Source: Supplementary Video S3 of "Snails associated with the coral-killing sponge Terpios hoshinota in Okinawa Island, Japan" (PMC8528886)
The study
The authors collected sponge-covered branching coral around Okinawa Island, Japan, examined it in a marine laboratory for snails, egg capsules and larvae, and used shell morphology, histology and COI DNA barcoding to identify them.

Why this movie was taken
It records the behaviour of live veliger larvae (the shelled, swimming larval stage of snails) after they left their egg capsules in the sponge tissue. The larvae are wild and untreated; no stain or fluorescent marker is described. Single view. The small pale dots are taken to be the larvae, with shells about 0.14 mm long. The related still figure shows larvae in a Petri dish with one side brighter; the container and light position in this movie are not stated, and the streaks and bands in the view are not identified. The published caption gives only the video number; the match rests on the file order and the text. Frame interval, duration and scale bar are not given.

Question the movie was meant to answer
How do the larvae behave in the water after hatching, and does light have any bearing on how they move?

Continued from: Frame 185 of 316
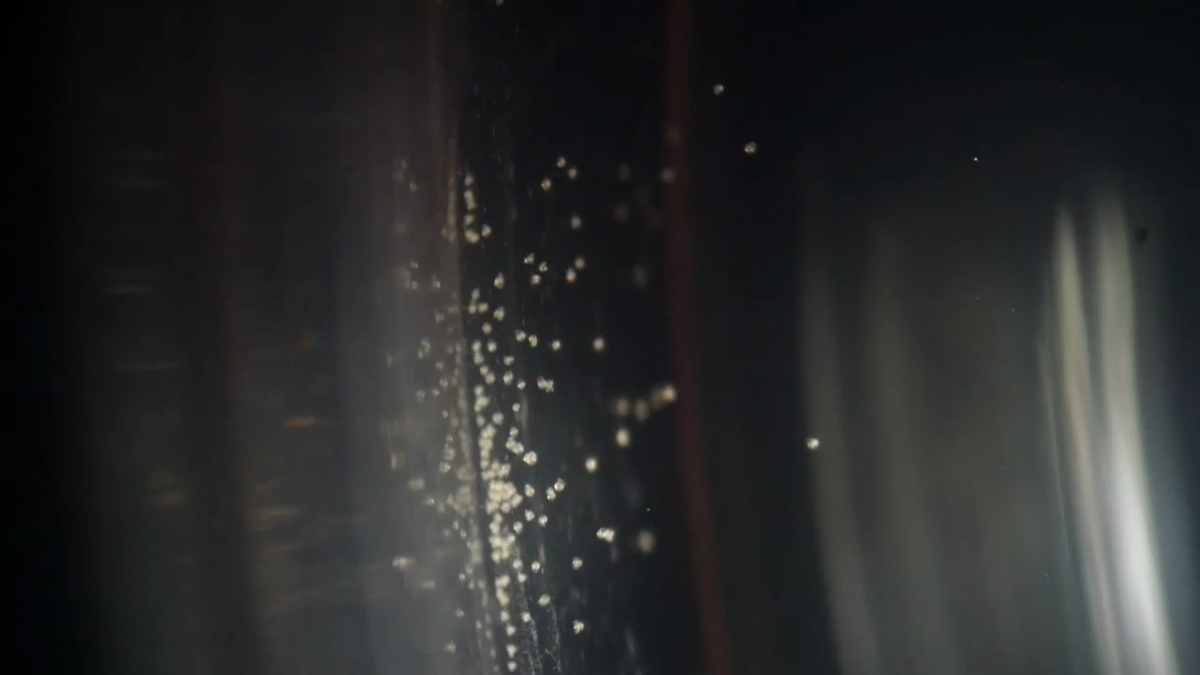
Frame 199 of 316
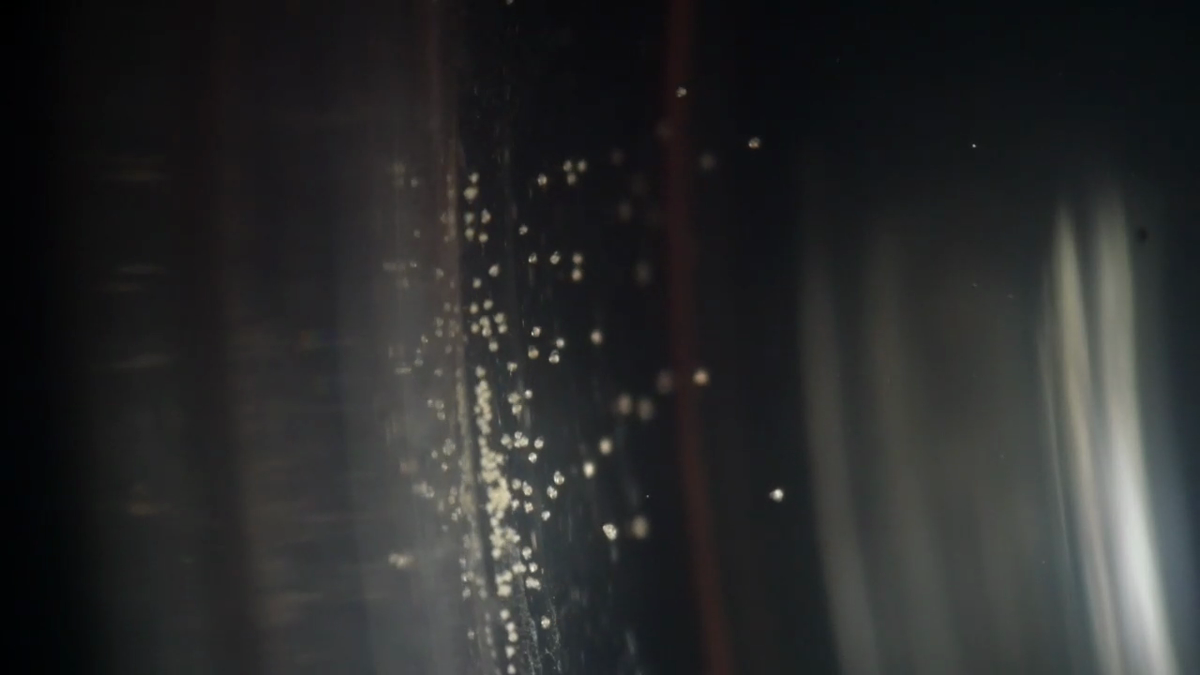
The larvae show more inward swimming this time, and it comes from both near and far. Two beyond the densest part of the band swim steadily in and reach its edge or come close to it. Far out, one larva keeps a nearly straight diagonal course toward the boundary and a second speeds up inward, while its neighbour hardly moves. Sustained velar beating probably drives these runs, and they fit a directional cue better than small loops do.

The bias is still not shared. The bright, blurred larva that crossed a dimmer one separates from it and swims on outward, and another blurred larva nearer the thin end also leaves, so among the fastest far larvae as many leave as approach. A few tiny specks slide together toward the thin end by about a shell width while marks on the boundary stay put; they may lie on a moving surface film, but the larvae's mixed headings do not follow them. Flow differing with depth remains possible, although a blurred pair nearby stays almost still.

Within the crowd, larvae string out into a longer column against the boundary, again suggesting that the surface constrains them. The inward far larvae are heading away from the bright streaks, but the light source remains unknown.

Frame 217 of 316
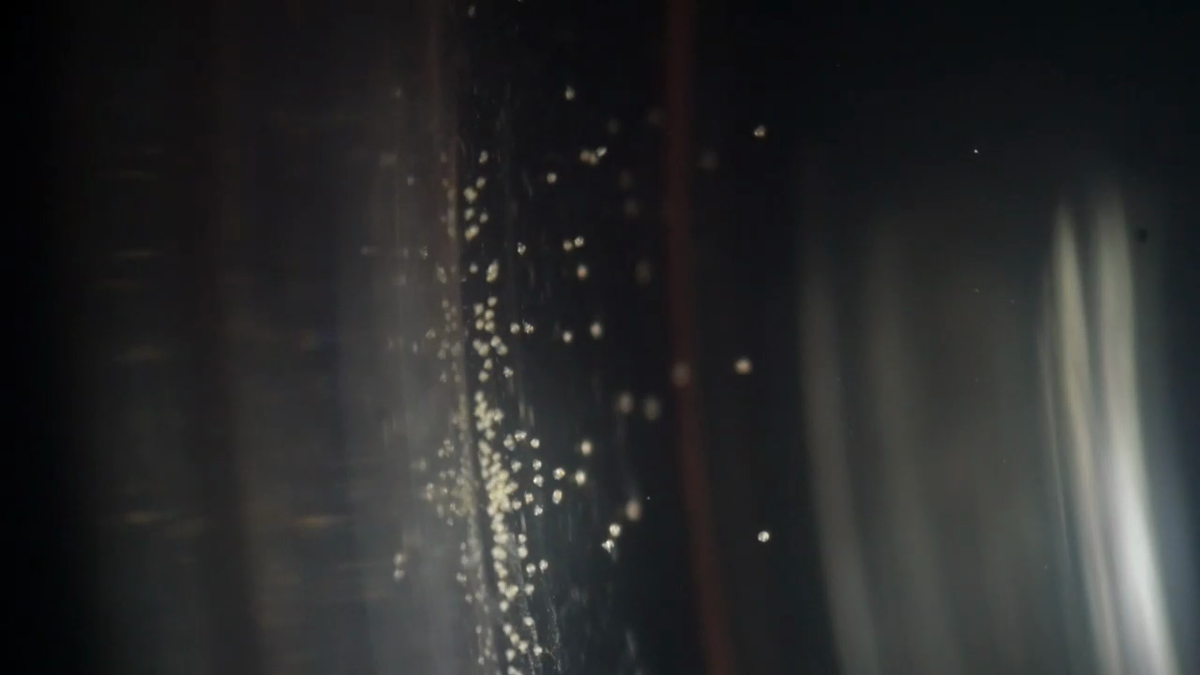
The larvae again show runs that start, stop and change course individually. One far larva keeps up its inward run, quickens slightly, then travels diagonally at a steady pace until it pairs with a larva left from a small trio beyond the band's thin end. Another trio member appears to leave along the boundary, neither in nor out. The other far larva that was approaching diagonally slows, stalls and edges back, so its approach was not sustained attraction.

Near the middle of the band, a close pair splits: one member swims quickly back to the crowd, while the other barely moves. A single bright spot beyond the dense patch opens into two larvae, another case of overlap.

The bright blurred larva speeds up outward and a dimmer one follows slowly, although a blurred pair between them and the band hardly moves, which weakens a shared deep current. Changes in how the velum is held, or helical paths, probably underlie these differences. The dense column persists, but light remains untested.

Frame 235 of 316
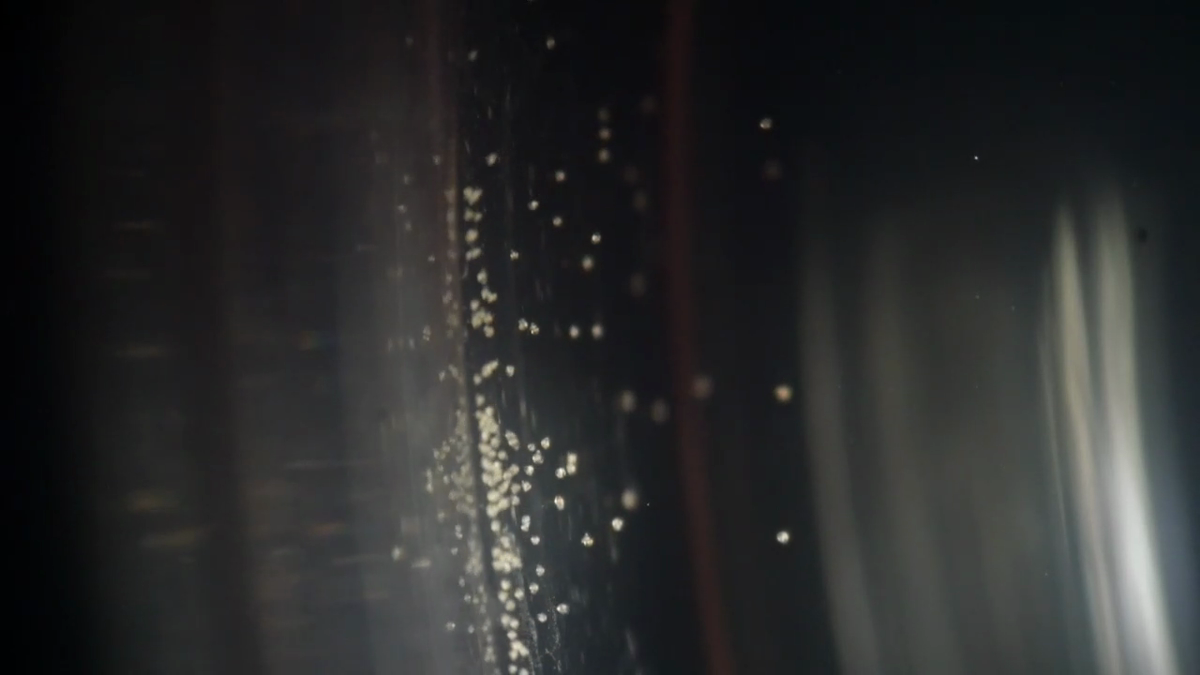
The larvae far from the crowd now mostly swim outward, so the earlier inward runs were not a lasting trend. The bright blurred larva and the dimmer one behind it keep going, another dim larva near the thin end leaves fastest of all, and the sharp larva that had begun to edge back now continues steadily away. Because that one is in focus, outward movement is not confined to one blurred layer. The unequal speeds, and the blurred pair that still hardly moves, fit individual velar swimming better than a uniform current, though local flow remains possible.

Closer in, one member of a tight pair heads back toward the band while its partner barely shifts. Two others close up until they overlap, and the small trio near the thin end becomes a line parallel to the boundary.

Within the crowd, the upper column contracts into clumps with gaps between them, while the dense lower part persists. The outward swimmers head toward the bright streaks, but these may be reflections, so this is not evidence of light attraction.

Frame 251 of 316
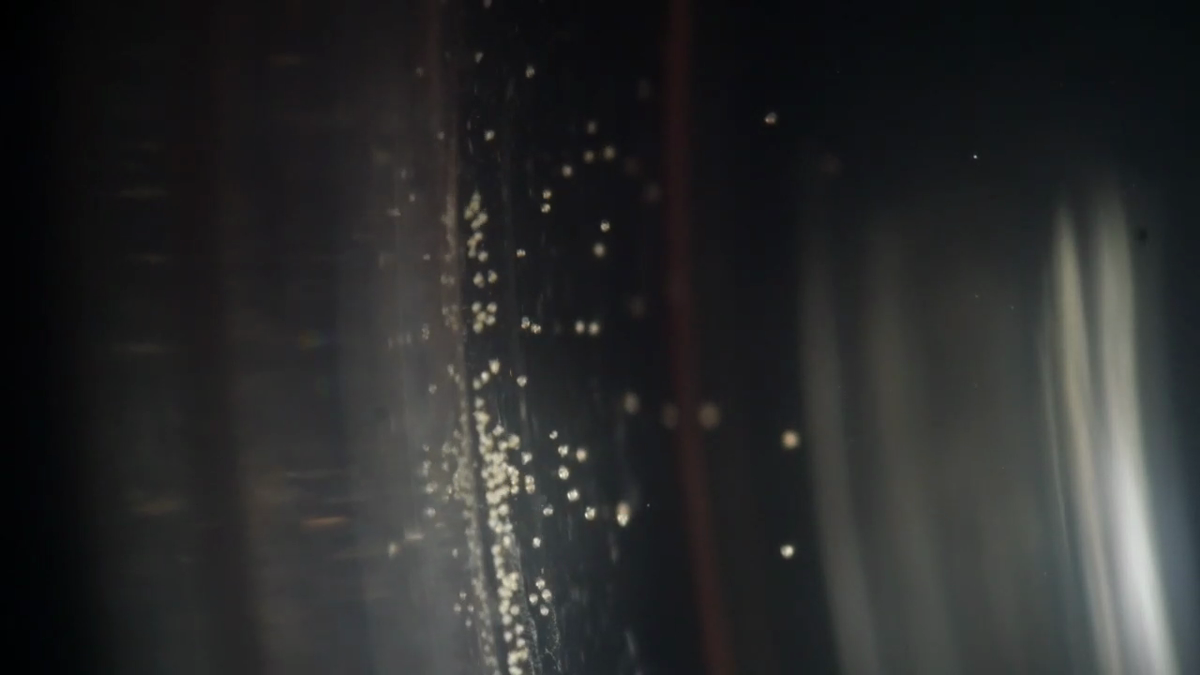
The larvae beyond the crowd have largely switched from swimming outward to swimming along the boundary, so the outward trend was also temporary. The bright blurred larva now travels toward the dense end at a steady pace, a dimmer one behind it goes the same way, and the sharp larva's outward run fades as it turns and gradually speeds up in that direction. Only the dim larva near the thin end clearly keeps leaving.

Nearer the band, several larvae move the opposite way, toward the thin end. Opposed flow or slow circulation could help produce this pattern, but a blurred larva between the two streams barely moves, so individual velar steering remains likely.

Encounters are again brief: a tight pair beyond the dense patch separates, the three-larva line near the thin end breaks into a triangle, and a sharp larva overlaps a blurred one, probably at another depth. The crowd persists. Movement neither clearly toward nor away from the bright streaks offers no evidence of light steering here.

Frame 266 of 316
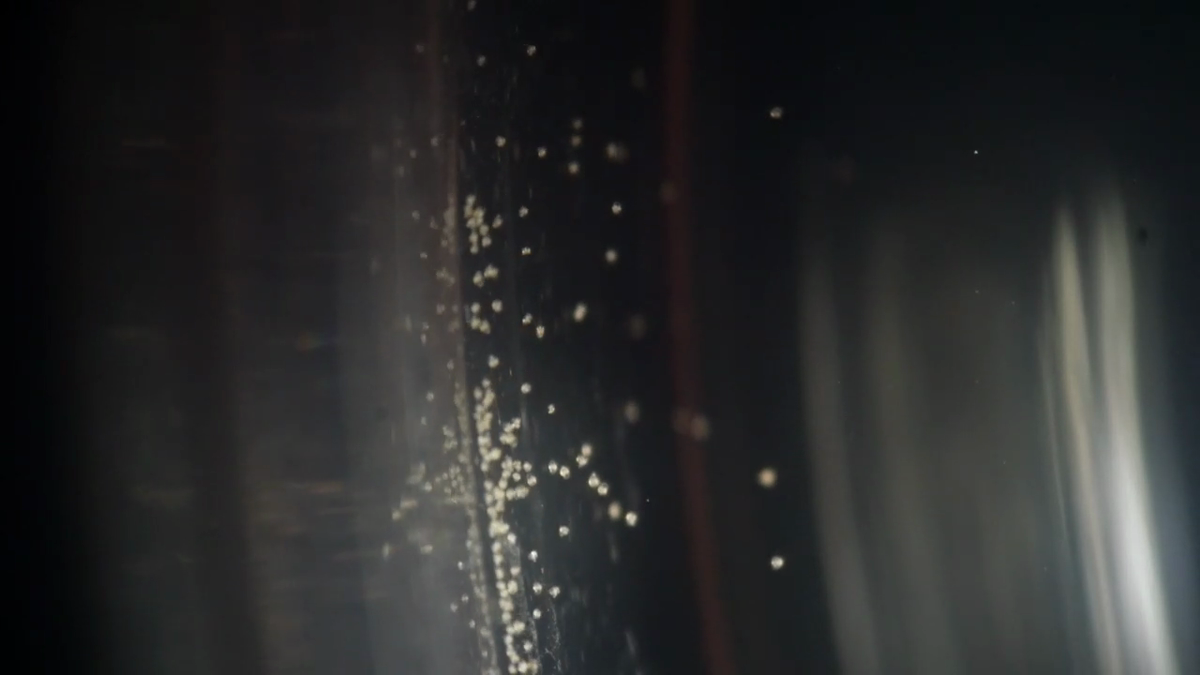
The larvae beyond the crowd now trace something like a slow circulation, so moving water deserves more weight than I gave it. Farthest out, the bright blurred larva and the sharp one, which had been travelling along the boundary, bend gradually inward. Nearer the thin end, several larvae move outward, while a pair closer to the band closes until it overlaps and shifts toward that end. I earlier took the nearly motionless blurred larva as evidence against flow, but the centre of a circulation would also be still. Local currents, perhaps stirred partly by the larvae's own cilia, could do this; similar helical turns or a shared cue remain alternatives. Not everyone conforms: two dim larvae converge from opposite sides, and the sharp larva that overlapped a blurred one edges outward as its neighbour moves inward.

Part of the dense crowd spreads into a short row reaching into the water, with other larvae chained beyond it. Light remains untested: the inward turns lead away from the bright streaks, but no lighting change accompanies them.

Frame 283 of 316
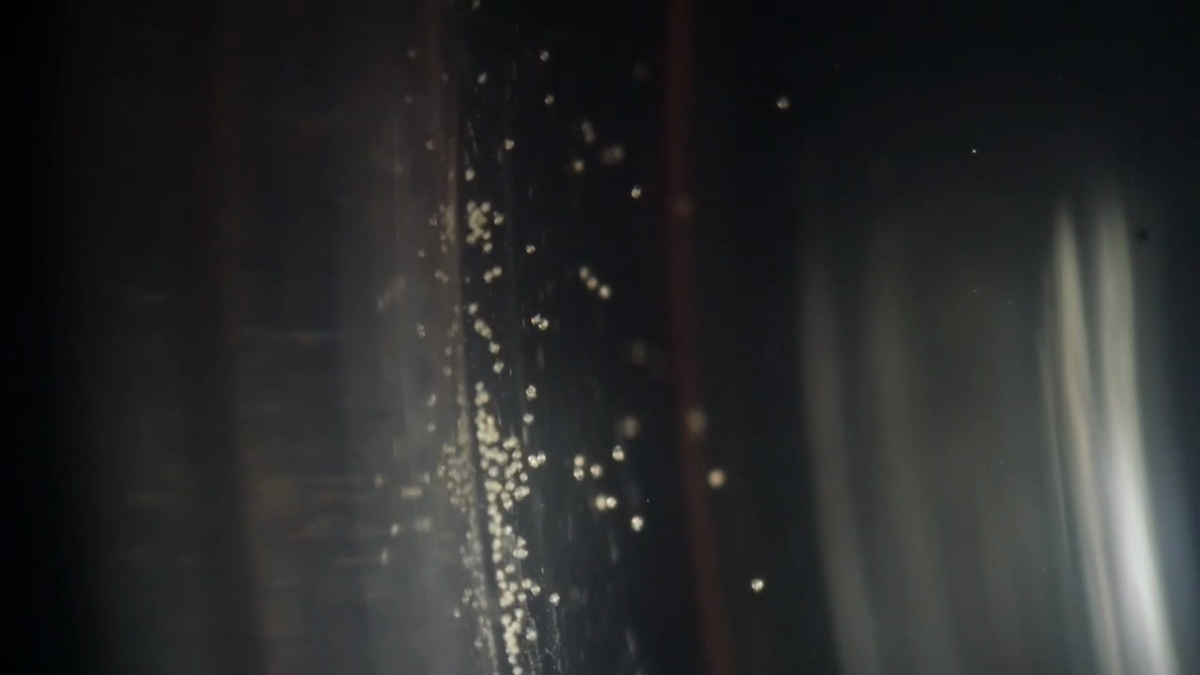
The larvae are once more moving on separate courses, and this weakens the simple circulation I proposed last time. Far from the crowd, the bright blurred larva swims steadily inward, and the sharp one angles inward and toward the dense end. Nearer the thin end, one larva still heads outward, as circulation would predict. In the water between them, however, one larva swims toward an overlapping pair that advances to meet it, and the pair then resolves into two, leaving three in a line. Individual velar steering, or flow differing with depth, explains this better than one shared gyre.

The row extending from the crowd breaks as two neighbours part: the inner one returns to the edge while the outer one moves away. Another larva crosses open water and joins the band closer to the dense end, so arrivals still help maintain the crowd. The two dim larvae that were converging now overlap, possibly only in projection. The far larvae's inward courses still fit a directional cue, but light remains untested.

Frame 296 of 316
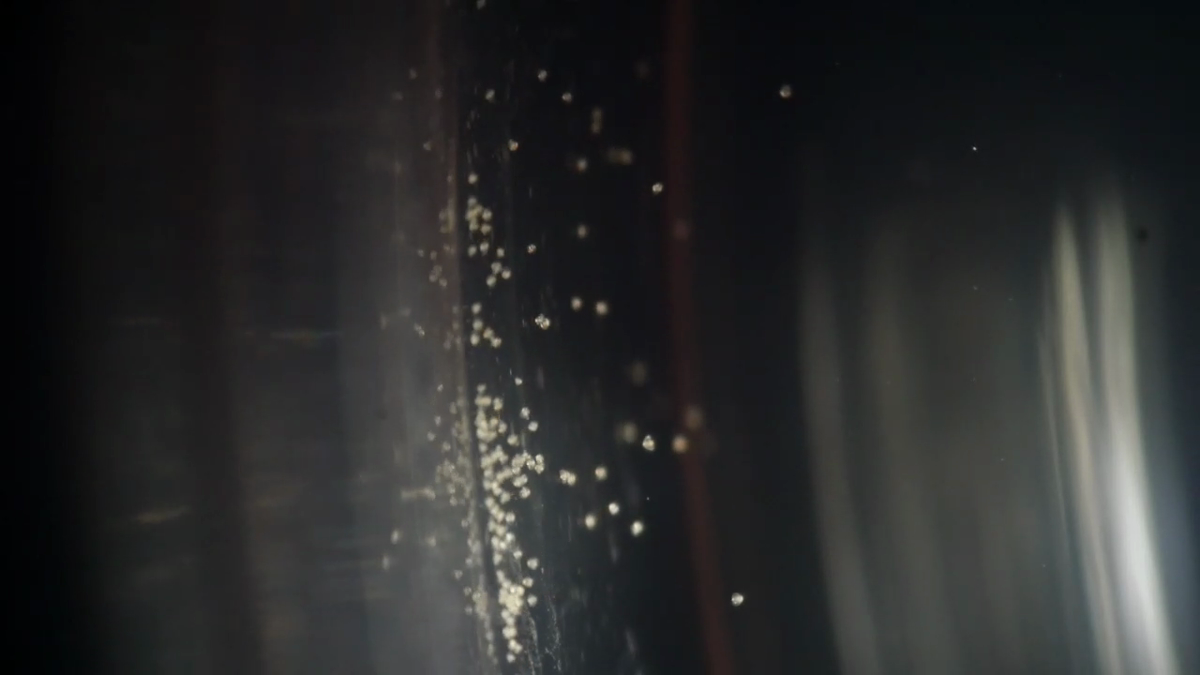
The larvae keep steering individually, and two opposite courses now nearly meet in open water. The bright blurred larva swims steadily inward on a diagonal toward the thin end, while a sharp larva leaves the crowd's fringe and moves outward to face it, passing a blurred neighbour that barely shifts. Differing depths could still put them in different currents, but independent steering explains the contrast more simply. The bright larva's inward course also continues the smooth bend it began after its outward run, so it may be the return arm of a loop rather than a new approach to a cue. The other far larva first drifts toward the dense end, then bends and quickens inward, as a cue-driven turn or a wide helix would look.

The three-larva line breaks up: one member leaves toward the thin end, while another curves inward past its slower neighbour. The loose group beyond the dense patch also opens, some members moving inward and one slightly outward, so these groupings remain brief.

The crowd holds against the boundary, though its small clump at the thin end loosens. Both far larvae approach it, away from the bright streaks, but this does not reveal where the light lies.

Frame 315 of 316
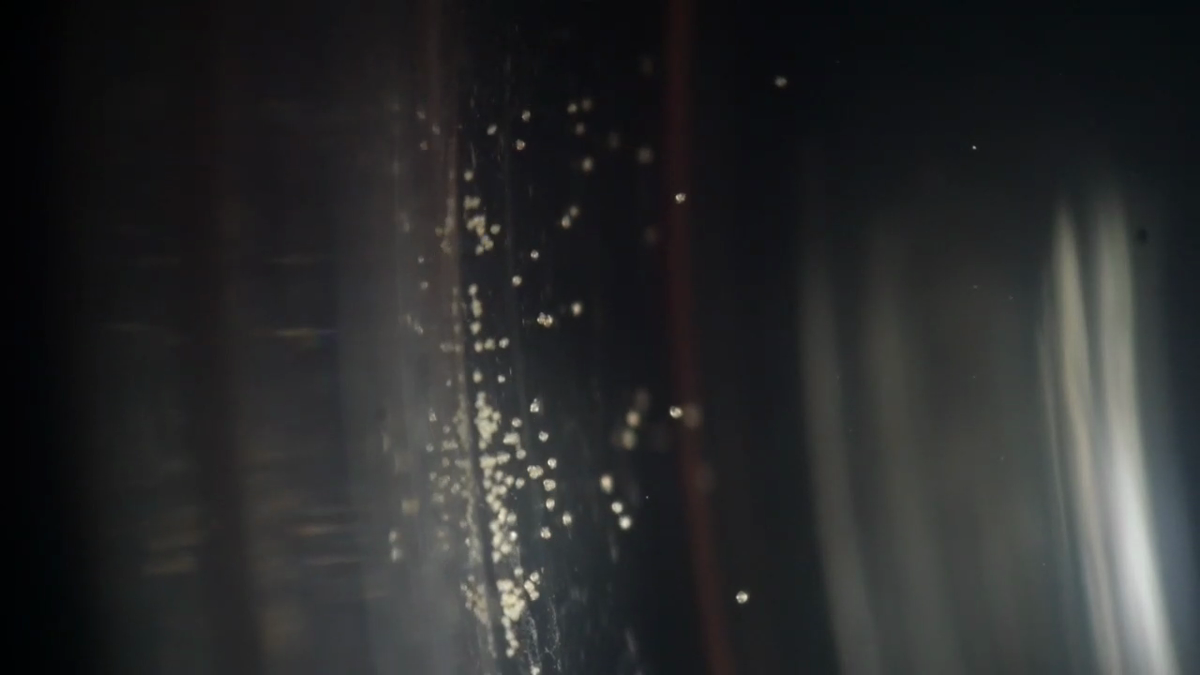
The larvae end as they began, gathered at the boundary but steering individually. The two on opposite courses overlap and pass: the bright blurred one continues inward to a blurred pair, while the sharp one goes outward, then slows and bends toward the thin end. Neither visibly deflects on passing, so they were probably at different depths. The bright larva is now within about a shell width of where it was around frame 169, closing a smooth loop roughly thirteen shell widths by ten. Its earlier outward run and its inward return were therefore arms of one turn, which a wide helix or circular swimming could produce without any cue. The far larva that had quickened inward soon turns and creeps outward, so its approach was not sustained attraction; another near the thin end also swims outward, slowing.

Beyond the dense patch, one larva swims steadily in while its three former neighbours close into a short line. The crowd's fringe opens into a loose column along the boundary, but the dense part persists.

Over the movie, the larvae exchange places without dispersing, probably through velar swimming combined with retention at a surface and perhaps a weak directional cue. With no known light direction or change, these frames cannot establish phototaxis.

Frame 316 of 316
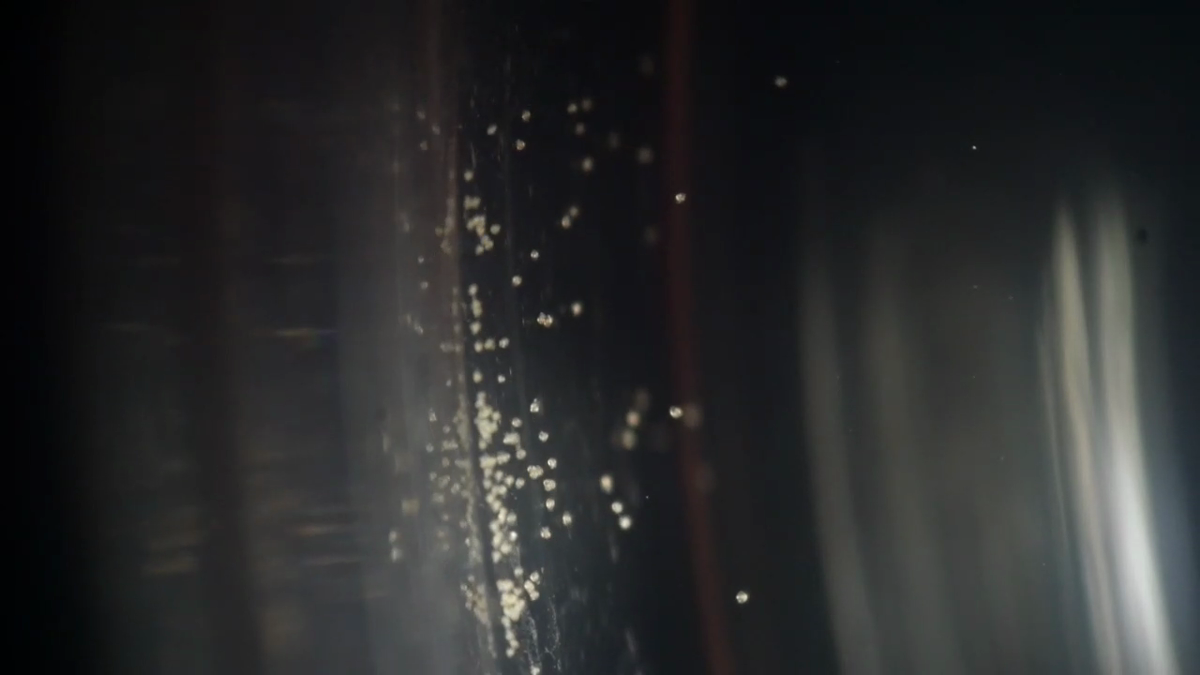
The larvae show no change here because the movie has in effect already ended: this last frame is almost an exact repeat of the one before, whereas successive frames elsewhere show steady small displacements. The crowd at the boundary, the loose column at its fringe and the larvae in open water all match. The stillness is therefore not evidence that they have stopped swimming, and velar beating is too fine to resolve here in any case.

The movie closes on an aggregation that persists while its members come and go, and the final frame adds nothing for or against light steering. Separating attraction to light from retention at a surface would need a known light direction, ideally one that is switched, to see whether the crowd moves with it.

